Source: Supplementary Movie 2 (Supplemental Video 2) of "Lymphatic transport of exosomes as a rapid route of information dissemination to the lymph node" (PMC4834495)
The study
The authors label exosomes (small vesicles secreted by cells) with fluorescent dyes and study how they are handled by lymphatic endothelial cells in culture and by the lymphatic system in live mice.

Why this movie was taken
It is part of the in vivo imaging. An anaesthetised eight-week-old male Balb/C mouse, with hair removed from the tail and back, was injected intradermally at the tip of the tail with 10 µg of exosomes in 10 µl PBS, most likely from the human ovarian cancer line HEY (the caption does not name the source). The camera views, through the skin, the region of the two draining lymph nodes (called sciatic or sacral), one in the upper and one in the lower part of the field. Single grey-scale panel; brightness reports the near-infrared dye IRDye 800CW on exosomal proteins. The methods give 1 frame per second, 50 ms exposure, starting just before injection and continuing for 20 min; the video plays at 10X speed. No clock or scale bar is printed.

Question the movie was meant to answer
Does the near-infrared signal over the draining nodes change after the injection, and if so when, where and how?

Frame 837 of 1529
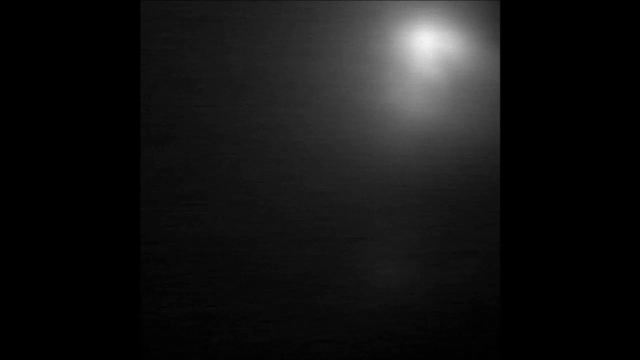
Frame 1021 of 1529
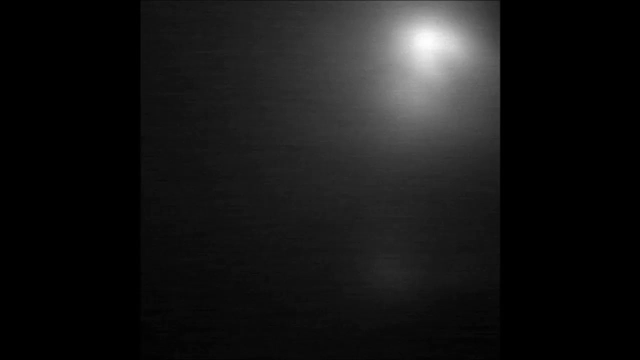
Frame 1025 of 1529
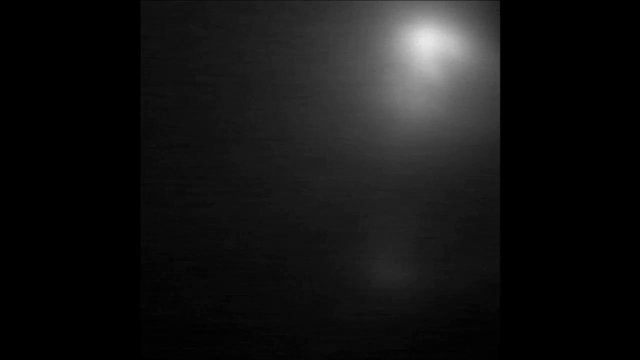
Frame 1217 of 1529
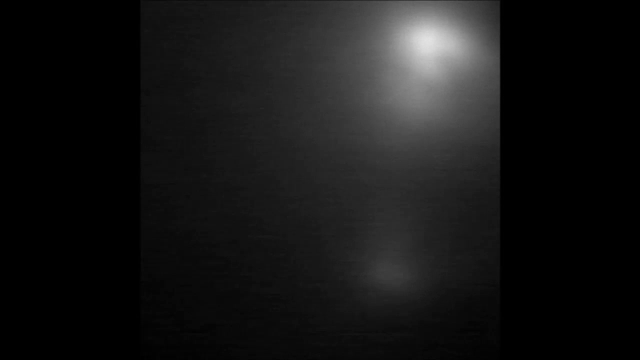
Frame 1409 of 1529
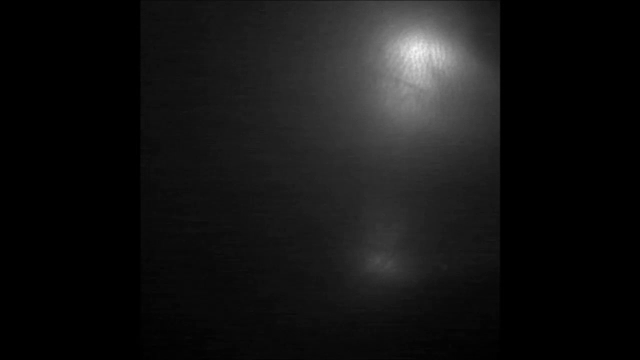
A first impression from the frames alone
Lower node loads in evenly spaced steps roughly a minute apart, and the spacing shortens. The noted step times at the lower node are its appearance at about 700, then about 867, 1030, 1199, 1340 and 1464. The intervals are therefore about 167, 163, 169, 141 and 124 video frames. That is more regular than chance packets would suggest, and it quickens late. The later noted upper-node steps (about 625, 762, 945, 1240, 1512) spread out instead. At about 3 video frames per second of real time, the lower rhythm would be roughly one step every 40-56 s, much slower than ordinary collecting-vessel contractions. Inference: a slow gating rhythm (bursts of contractions, valve or pressure build-up at the node inlet) sits on top of normal pumping, and the two sides change in opposite directions. Caveats: there are only six events read by eye, small steps may be missed, and one step falls at a recording join.

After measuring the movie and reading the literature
Lymph node fills in steps, without proven rhythm
In one mouse movie, the fainter of two lymph nodes brightens in six clear jumps with flat pauses after a tail injection of dyed vesicles, but further small jumps and cuts in the movie mean that an even or quickening rhythm is not shown, and its cause was not tested.

What cannot be tested comes first. There is one node movie, cut and rescaled, and no simultaneous recording of its feeding vessel. Cause, true period and replication are therefore open.

What is seen: in this one node, six of six jumps noted by eye are recovered by a blind detector in three of three measuring regions. Their windows hold 77% of the rise in 17% of the time. None of seven control places gives a jump. The changes are centred on the node and the upper node does not jump with them. No image shift was found at the five steps tested, though blur before the refocus weakens this.

The rhythm is weaker. Jumps near 577 and 1118 also recur in all three regions of; the second is about as large as the accepted step near 1340. The intervals then run from 84 to 171 frames instead of 124 to 169. Random events with a minimum gap give p from 0.02 to 0.16 for the fuller sets, against 0.002 or less for the hand-picked six. The third step lies on a cut where time may be lost, and a refocus lies inside the first 'short' interval. Quickening rests on two of five intervals; the opposite drift of the upper node also crosses these joins.

Movie 1 offers a clue. Four surges pass in its dominant tail vessel, 75-103 frames apart; three were measured and travel along the vessel. Lymph can thus already come in spaced surges before the node, so a gate at the node inlet is not needed. Against transferring this directly, the non-dominant vessel there rises almost smoothly, and the lower node here is the non-dominant one. The non-dominant node is also mostly smooth in Fig 4d and smooth in Supp Fig 4d. Steps in a non-dominant node are thus clear in one of three records. Two surges were transient, one came with tail movement, and the node signal declines between some steps.

The paper does not discuss steps, but Fig 4d plots the dominant node rising in uneven steps. Its packet counts concern faster fluctuations. Nearby work ties packets to vessel contraction and describes contractions with inconsistent pauses.

Conclusion: stepwise filling is confirmed for one node in one movie. Even spacing is suggestive only; quickening and opposite trends are not established. Irregular delivery of lymph is the likeliest cause, at about 60%, and is inferred. Raw, uncut vessel and node recordings made together in several mice would decide.

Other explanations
1. Slow oscillator or gate at the node inlet on top of ordinary pumping, about 12%. FOR: the six largest steps are fairly even (p about 0.002 post hoc). AGAINST: recurring extra jumps, a join on one step, surges already present upstream in a tail vessel. Ordinary pumping was not resolved between steps, and that spectrum was never shown able to detect it, so 'on top of pumping' is untested.
2. Handling, posture or anaesthetic-depth events that push lymph forward, about 13%. FOR: 3 px tail shift at one Movie 1 surge; animal displaced at 333-345 and about 389 in Movie 2; refocus at 1257. AGAINST: no shift at 5 tested steps (weak before refocus); the two nodes step at different times.
3. Display, focus or motion artefact for the whole step set, about 5%. AGAINST: 0 of 7 controls, localised change maps, opposite or flat upper node. It remains a possible contributor to the join step and explains the jump at 1257.
4. Something else, including deep tissue or breathing changes in how light leaves the node, about 10%. Not tested.

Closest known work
Nearest: PMC4834495 (source, opened), Fig 4d: a node loading in uneven steps. Left as new: steps in the non-dominant node of this movie, with measured times and sizes. PMC3744037 (opened): NIR in rat tail; dominant and non-dominant vessels carry discrete packets, with higher frequency at arrival; vessels only, and the non-dominant vessel usually rises more gradually. PMC6639358 (opened): packets are in sync with vessel contraction ex vivo; no node loading in the passages read. PMC4785392 (opened): mouse flank collector, about 6.5 contractions per min, faster than these steps. PMC5147819 (opened): model replicating in vivo contractions separated by inconsistent periods of latency; fits irregular timing. PMC13568506 (opened): anaesthetic changes packet frequency, width and integral in rats. PMC8123113 (opened): NIR packets in mouse tail. All were read as passages, not in full. Nine title-and-abstract searches gave no report of node loading in even steps about a minute apart.

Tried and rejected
First Movie 1 region missed the vessels and was redone on the vessel ridge. A check lost its printed output and was rerun. Tested scatter from the upper node, rigid motion, held frames, gain at joins and control regions. A search for ordinary pumping between steps gave no stable peak; with no positive control it is not evidence of absence. Shuffle p values change with the event set and the assumed minimum gap, so none is used as proof. Dye per step cannot be compared across joins without raw data.

